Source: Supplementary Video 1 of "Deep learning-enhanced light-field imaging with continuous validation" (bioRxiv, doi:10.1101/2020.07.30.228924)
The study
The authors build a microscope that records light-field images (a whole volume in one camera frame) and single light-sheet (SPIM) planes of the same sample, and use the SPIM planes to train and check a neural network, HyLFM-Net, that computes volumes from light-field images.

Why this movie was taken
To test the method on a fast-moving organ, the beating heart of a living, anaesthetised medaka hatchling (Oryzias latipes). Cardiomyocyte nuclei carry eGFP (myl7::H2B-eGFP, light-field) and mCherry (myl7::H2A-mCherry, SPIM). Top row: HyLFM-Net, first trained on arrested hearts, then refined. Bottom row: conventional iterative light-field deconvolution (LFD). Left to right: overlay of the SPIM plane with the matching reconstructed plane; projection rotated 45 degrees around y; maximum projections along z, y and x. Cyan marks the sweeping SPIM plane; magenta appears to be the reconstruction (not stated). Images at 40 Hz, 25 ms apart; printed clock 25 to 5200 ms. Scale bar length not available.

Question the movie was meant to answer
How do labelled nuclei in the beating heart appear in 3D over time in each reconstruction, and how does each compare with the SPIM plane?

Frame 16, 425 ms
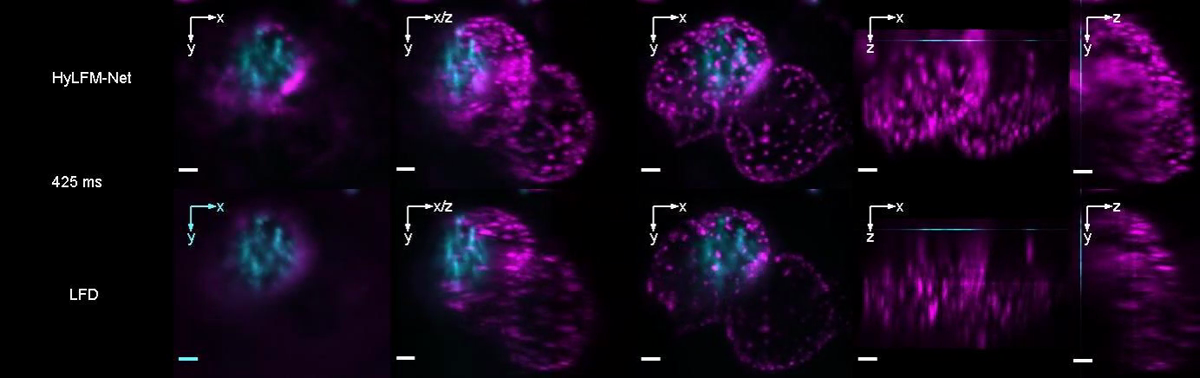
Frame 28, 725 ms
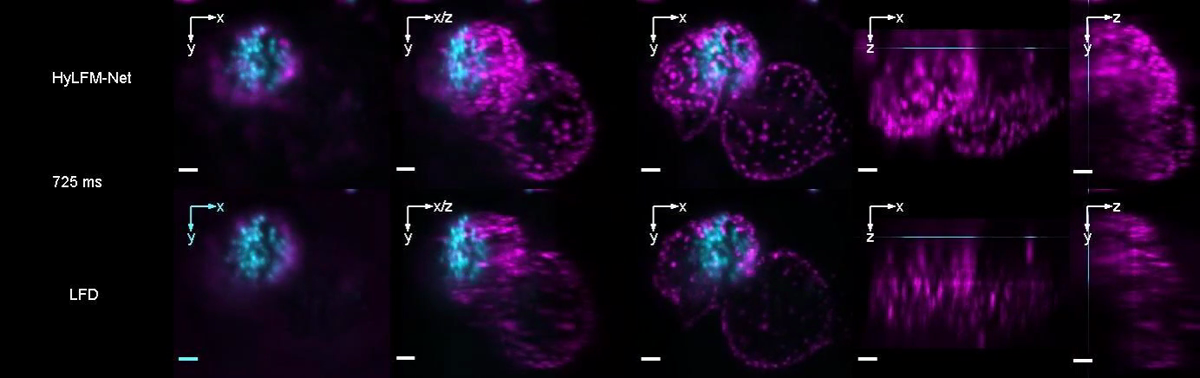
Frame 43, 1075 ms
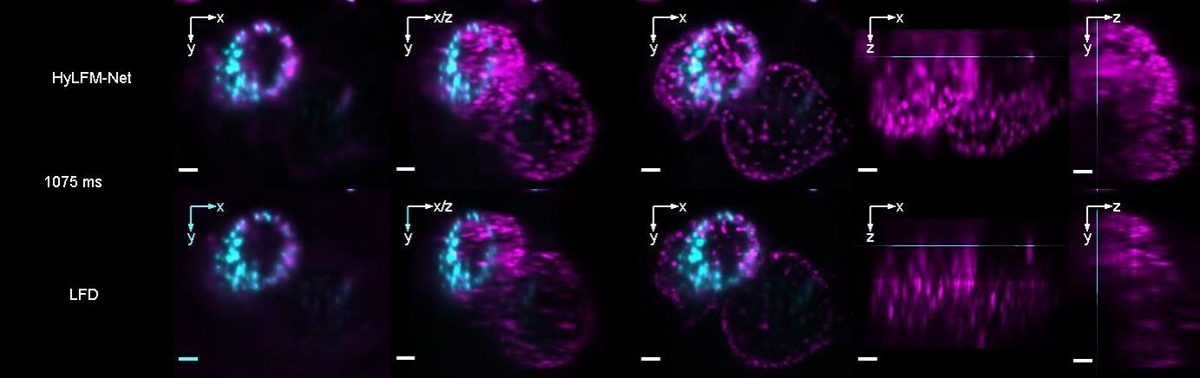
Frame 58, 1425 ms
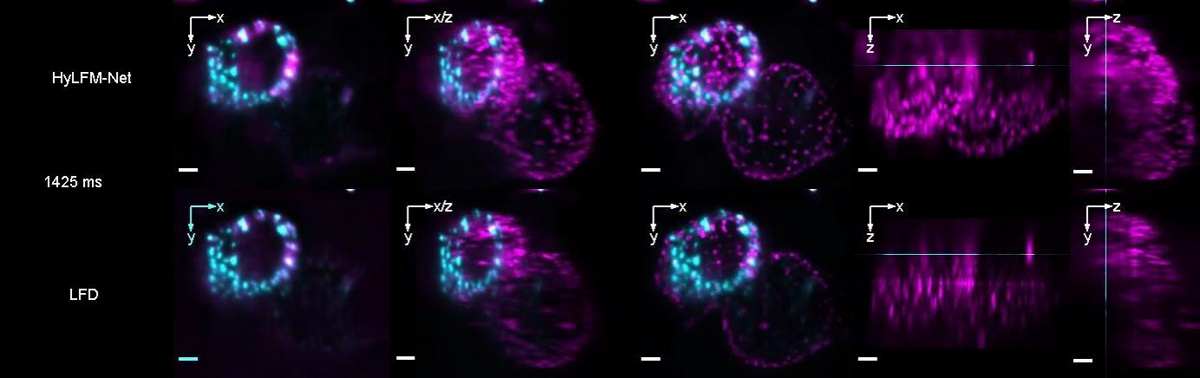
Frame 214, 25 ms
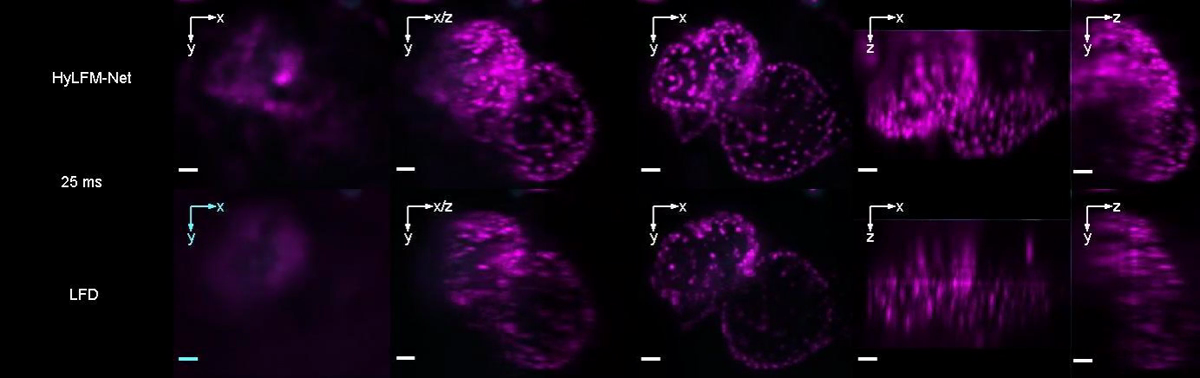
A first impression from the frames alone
A line of muscle nuclei lies outside the small contracted ventricular ring. Frames: at 3725 ms SPIM and HyLFM-Net both show a single-file line of nuclei leaving the canal and ending away from the ventricular ring. A sparse, pointed outline projects from the same side whenever the ventricle is tight, and it merges with the chamber outline when the ventricle widens (2975 ms). The notes do not explain it. Inference: it could be a thin ventricular shoulder that does not contract inward with the rest, a fold of the canal wall, or part of the inflow or outflow myocardium lying alongside. A weakly shortening wall sector would be the most interesting of these.

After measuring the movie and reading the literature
A thin wall strand beside the contracted ventricle
A single-file line of heart-muscle nuclei that stands clear of the contracted medaka ventricle is real and is continuous with the chamber wall when the heart relaxes; it is most likely ordinary wall between the atrium and the outflow, and whether it shortens less than its neighbours is not settled.

The test that would decide the reader's preferred idea, tracking the strand's nuclei in 3D through the beat, could not be run on this movie. What the pixels settle is that the structure is real and part of the ventricle.

A thin line of myocardial nuclei leaves the junction between atrium and ventricle and, around 3725 ms, ends at a point clear of the tight ventricular ring. The light-sheet channel alone shows it in frames from about 109 to 165, across many depths and several beats, and the network reconstruction overlays it. It is present in 3 of 3 movies and in the arrested heart of Fig. 2a-c. An artefact is excluded.

"Outside the ring" holds only in contraction. In relaxed frames the line is the lower ventricular wall, continuous around the corner (frames 113-121). In contraction the thick wall draws away and a gap without nuclei appears. In Supplementary Video 2 the gap is dark in every strongly contracted frame at -20 um and in no relaxed one; at -40 um it only dims.

Does the strand shorten less? The evidence is mixed, from one heart, two planes and about nine beats. Compared at the extremes of left-wall position, the strand shortens by 4% and 8% while the chamber narrows by 20% and 19%. Over the whole beat, however, strand length ranges by 14% and 16% against 21% for the width, and its change lags the wall by about six kept frames. The first comparison therefore understates its shortening. I also compared a path length with a width, using landmarks rather than tracked nuclei, in a wall that crosses the plane. Earlier traces, discarded as faulty, pointed to more shortening of the strand. A weakly shortening sector remains possible, at about 35%.

The likeliest anatomy is ordinary. Teleost hearts have an inner curvature and a myocardial conus leading to a smooth-muscle bulbus. A single-layered wall reaching from the canal to a blunt-ended corner fits the inner curvature and outflow pole. This is inferred from position; no bulbus, valve or blood is seen, and the gap may be wall leaving the plane.

The paper shows the strand in Fig. 2 and Supplementary Figs 7 and 8, but the passages searched neither name nor measure it. The nearest paper opened reports segmental differences in ventricular wall velocity in zebrafish; medaka work at these ages gives wall strain without a separate value for this wall in the passages read. What is left is a description of this wall in hatchling medaka, of low to modest interest.

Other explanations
1. Same wall, cut obliquely and shortening much like its neighbours, perhaps later in the beat: about 60% on the shortening question (compatible with the anatomy above). For: continuous in diastole, full-beat range 14-16%, lag of about 6 kept frames. Against: 4-8% at matched phases.
2. Fold of the canal wall: about 5%. Against: extends about 50 px to a corner that persists in the arrested heart.
3. Atrial inflow myocardium lying alongside: about 3%. Against: joins the ventricular wall at its far end in diastole; the atrium has its own pointed corner on the opposite side.
4. Reconstruction or timing artefact: <1%. Against: seen in SPIM alone, HyLFM, LFD and the static heart.
5. Abnormal non-contracting patch: about 2%. Against: seen in 3 of 3 movies and the static figure heart.

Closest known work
Nearest opened: PMC8284633 (passages), zebrafish light-field/light-sheet, ventricle split into 4 segments along the canal-to-outflow line, segmental differences in wall velocity. Same: non-uniform ventricular wall motion. Different: zebrafish 3-5 dpf, velocity rather than shortening. 
PMC11346936 (passages): medaka 3-14 dpf, flow, pressure and endocardial wall strain, narrow outflow tract joining ventricle and bulbus; no separate strain for this wall in the passages read. 
PMC10283270 (passages): zebrafish, tracked cells of atrium, ventricle and canal differ in displacement. 
PMC5962599 (passages): arterial pole anatomy, conus between ventricle and bulbus, inner and outer curvature. 
PMC4735684 (passages): teleost bulbus is smooth muscle; elnb in medaka bulbus. 
PMC13195751 (passages): zebrafish arterial pole; no wall motion in the passages read. 
PMC6538350 (segmental displacement): could not be opened. 
What is left as new: only a description of this wall in hatchling medaka, with its shortening unsettled.

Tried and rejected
Tip-to-canal chord in the z projection gave a large change (26-50 px), which speaks against weak shortening but is unreliable because the ventricle partly hides the canal notch. In a first Video 2 trace the strand varied 37% and the outer arc only 8%, opposite to the weak-shortening idea; the strand trace jumped onto the left wall and the outer arc was clipped at the crop edge, so both were discarded. A continuity trace broke off in systole and was discarded. The minimum-cost path between tip and notch overlies the strand and was kept. Tip lags of 17 kept frames in a check reflect the sign chosen. My first draft called the wall 'barely shortening'; the full-beat range in a check does not support that wording, so it was withdrawn.

